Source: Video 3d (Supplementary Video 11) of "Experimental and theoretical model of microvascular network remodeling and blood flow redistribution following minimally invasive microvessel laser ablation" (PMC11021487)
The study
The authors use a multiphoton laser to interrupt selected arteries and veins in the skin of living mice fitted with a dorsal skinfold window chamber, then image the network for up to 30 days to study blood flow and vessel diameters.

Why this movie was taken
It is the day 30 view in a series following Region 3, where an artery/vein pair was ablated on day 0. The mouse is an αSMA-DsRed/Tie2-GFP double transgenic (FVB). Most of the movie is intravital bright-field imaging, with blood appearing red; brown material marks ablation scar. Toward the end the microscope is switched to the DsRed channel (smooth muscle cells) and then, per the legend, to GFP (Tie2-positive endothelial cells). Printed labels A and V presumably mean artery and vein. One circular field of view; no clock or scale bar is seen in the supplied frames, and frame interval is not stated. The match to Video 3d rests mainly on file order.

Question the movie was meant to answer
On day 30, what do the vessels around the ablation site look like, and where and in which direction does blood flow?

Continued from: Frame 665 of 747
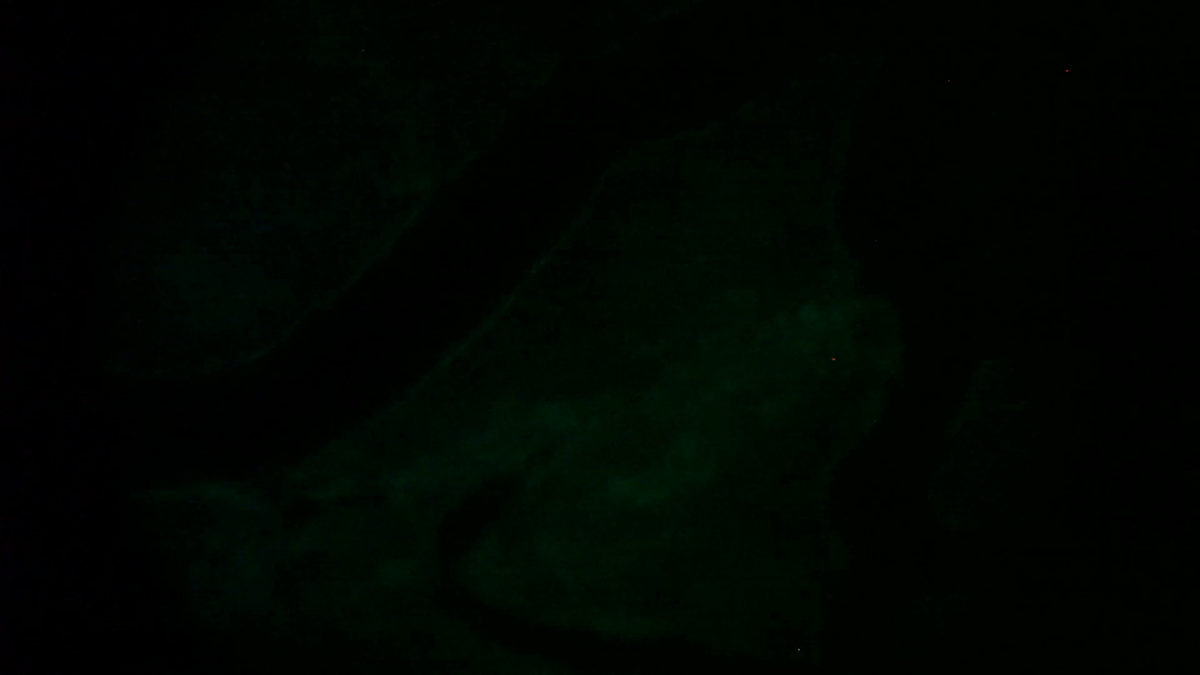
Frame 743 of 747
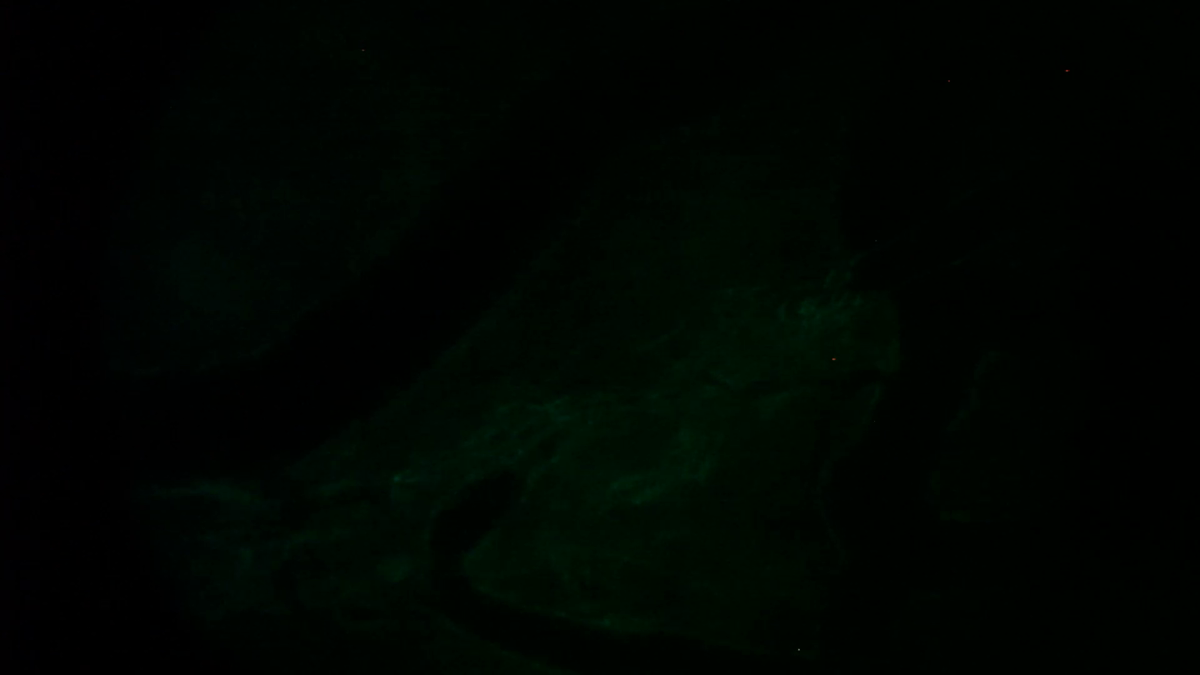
The Tie2-positive endothelium now resolves as fine strands at both ends of the arterial gap: a mesh beside the lower artery's thin extension, and curled strands in the tuft. Between them, alongside the hairpin, the signal stays mostly hazy with only short strands. The venous arch's rims fade as the strands sharpen, so focus has moved to another depth and no new vessel has formed. Just beyond its neck, the lower artery continues as a slender dark lumen between brighter edges, so it is not a blind end there. Farther on I lose that lumen among the strands. A capillary bed fed from both ends fits this pattern, but the label does not prove a continuous bridge, and scar autofluorescence contributes, since the brown scar itself is among the brightest structures.

Two thin parallel lines also cross the dark vein where the upper artery passes. They are probably the artery's walls on the objective side, since the vein's hemoglobin would dim signal from beneath; this strengthens the case for a crossing over a shunt. The hairpin's dark limb returns with focus, confirming that it had not emptied. A wall label cannot report flow.

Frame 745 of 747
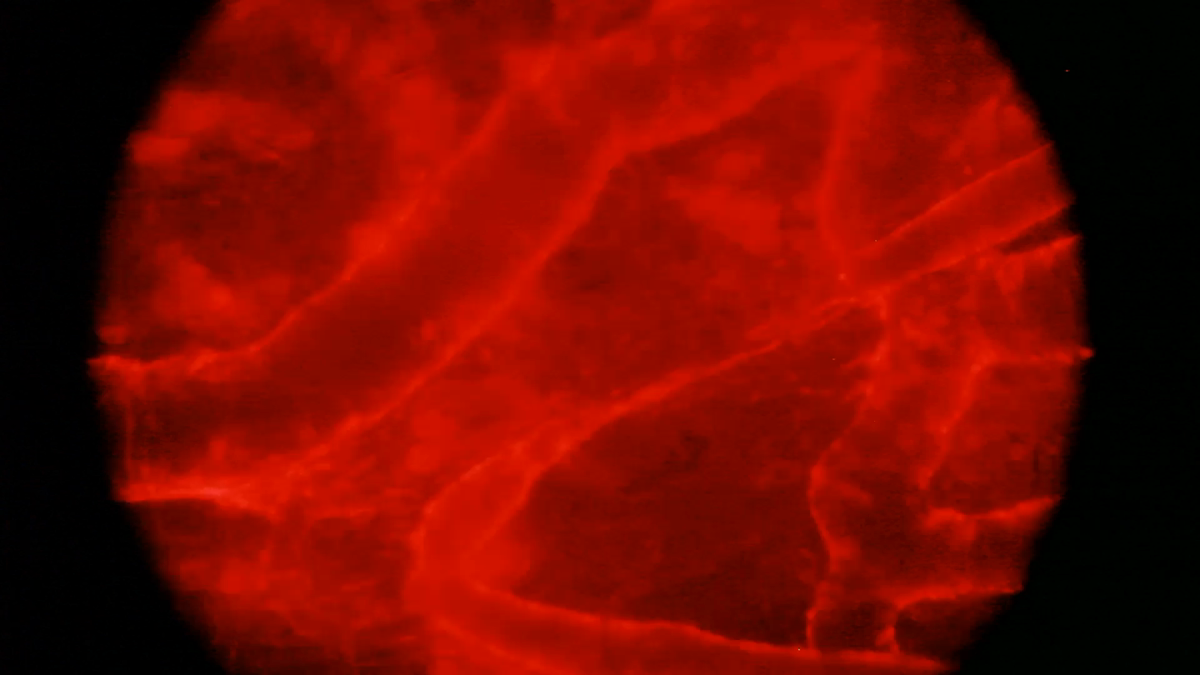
Smooth muscle now supplies the contrast: the channel has switched to αSMA-DsRed, so the new pattern reveals a different cell layer and does not mean the tissue changed. The artery walls and the venous arch's rims both show as bright lines around dimmer lumens, over a strong general glow. The lower artery's bend is the exception and glows across much of its width.

The key finding lies between the artery ends. The lower artery's coat tapers past its neck into a slender strand that follows the thin extension, passes the hairpin's bend and runs on inside the hairpin toward the tuft. Near the upper artery it steps sideways into short paired lines, so it spans most of the gap but is not continuous. In bright field the red-cell pattern moved through thin vessels along much of this course, so at least parts of the strand probably coat perfused vessels. In other tissues, capillaries that carry sustained flow can recruit smooth muscle and become arterioles, which may have happened here.

In its thinnest part the strand looks like a single line without a resolved lumen. Scar myofibroblasts also express αSMA, so a continuous open bridge remains unproven.

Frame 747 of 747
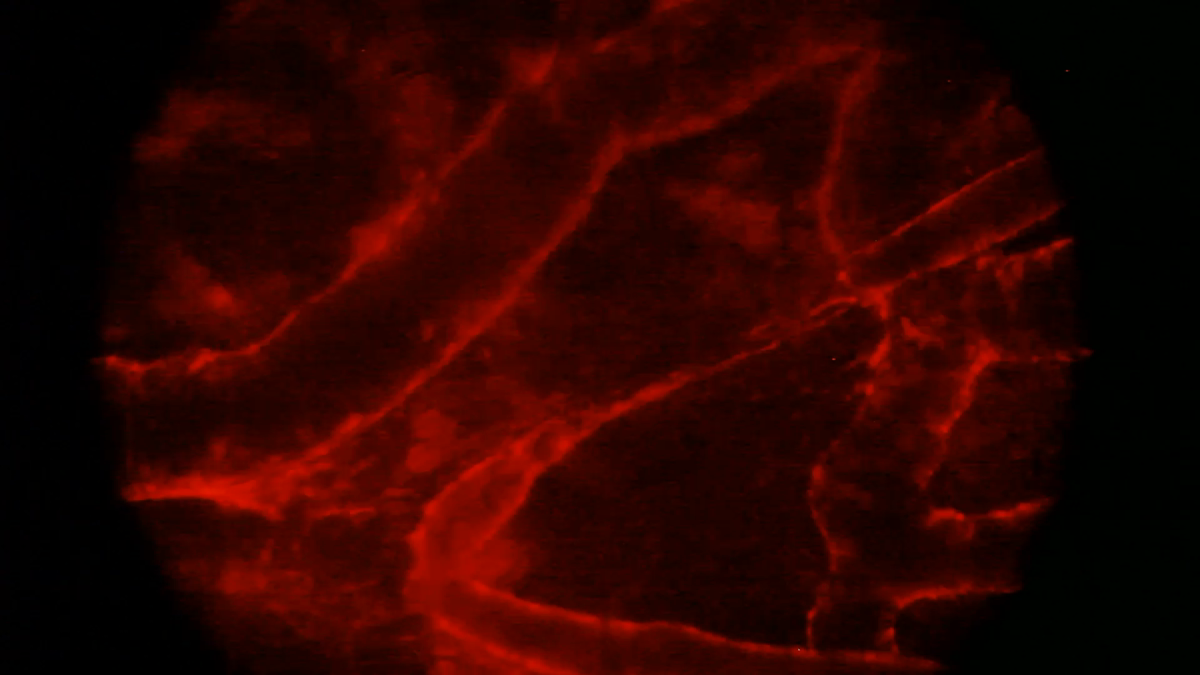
The smooth muscle layer has not changed over these two frames. Background glow drops everywhere, so an exposure or display adjustment, not lost αSMA expression, makes the walls stand out. The upper artery's centre is now clearly dark between two sharp wall lines that carry on across the vein; the lower artery's bend still glows across its width.

The αSMA-positive strand between the artery ends is solid leaving the lower artery and past the hairpin's bend, then breaks and steps sideways into two short, nearly parallel lines reaching the upper artery. These could be opposite walls of a small muscular vessel, a bridging arteriole leaving the focal plane at the step, or two separate strands or scar myofibroblasts.

The movie therefore ends with a broad, intact venous detour and a probable but interrupted muscle-coated link between the artery ends. In bright field, the lower artery carried blood toward this gap, and the thin vessels near the strand carried it away from the tuft toward the lower artery's extension. The two ends thus probably supply the same small bed from opposite sides, so the link need not carry much through-flow.

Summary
The skin microvasculature of this mouse, 30 days after an artery and vein were cut, is stable in form but actively perfused. Smooth-muscle-coated arteries face each other across a sparsely vascularised scar, and wide veins form a continuous arch around it. Through bright field (frames 1 to about 569), calibres held within a few percent. The lower artery carried blood from its intact trunk toward its severed end throughout. Thin vessels by the tuft carried red cells toward the hairpin's bend, and a faint branch carried them on toward the lower artery's extension. Two tributaries drained the scar edge: a pale gap travelled along one into the vein (about 265 to 385), and the other filled with red cells at about 480 to 510. At the outlet they share with the hairpin, the vein's stream divided both ways. From frame 571, probable Tie2-GFP signal lined the venous arch (665) and showed strands at both arterial ends (743), although scar autofluorescence contributes. From about 745, αSMA-DsRed showed muscular walls and a tapering strand across most of the gap, broken near the upper artery. These late changes came from channel and focus, not from the tissue.

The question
The movie answers much of the question. A broad venous arch bypasses the scar, no large artery crosses it, and only fine vessels lie between the artery ends. The scar and vessel layout match the same region's earlier movies, which supports the day 30 assignment. In those, the venous detour is a thin loop on day 6, broad and tortuous on days 20 and 23, and straighter here, so it did enlarge. Flow in the lower artery runs toward the cut, which the authors' legend calls reversed relative to before ablation. The legend says the same of the upper artery. Here its direction is only hinted: a weak pattern moves toward the crossing, barely above noise. Both ends therefore probably feed the capillary bed, which drains through the hairpin and tributaries. Flow in the venous arch, and an unbroken lumen across the gap, remain unresolved.

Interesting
First, the αSMA strand follows thin vessels in which red cells move from the tuft toward the lower artery's extension, while the lower artery pushes blood the other way. Two opposed inflows may meet there, so a muscle-coated link could exist with little through-flow. A similar strand already spans much of the gap on day 23. Confidence is moderate; the channels may not align exactly, and myofibroblasts express αSMA. Labelled red cells imaged in depth with both reporters would test it.

Second, the vein's stream splits where the hairpin opens, and the part moving toward the artery crossing repeats about every 12 frames. The stretch between the two side veins may be a slow zone fed mainly by scar-edge drainage. Confidence in the split is high and in the explanation low to moderate; velocity mapping across the whole vein at a known frame rate would decide.

Third, the small tributaries fill unevenly, one with a passing gap and one with a sudden gain of red cells, while the hairpin stays full. Uneven red-cell partition upstream could explain this, and so could changing arteriolar tone. Confidence in the events is high and in the cause low; tracking labelled red cells through the feeding branches would distinguish them.

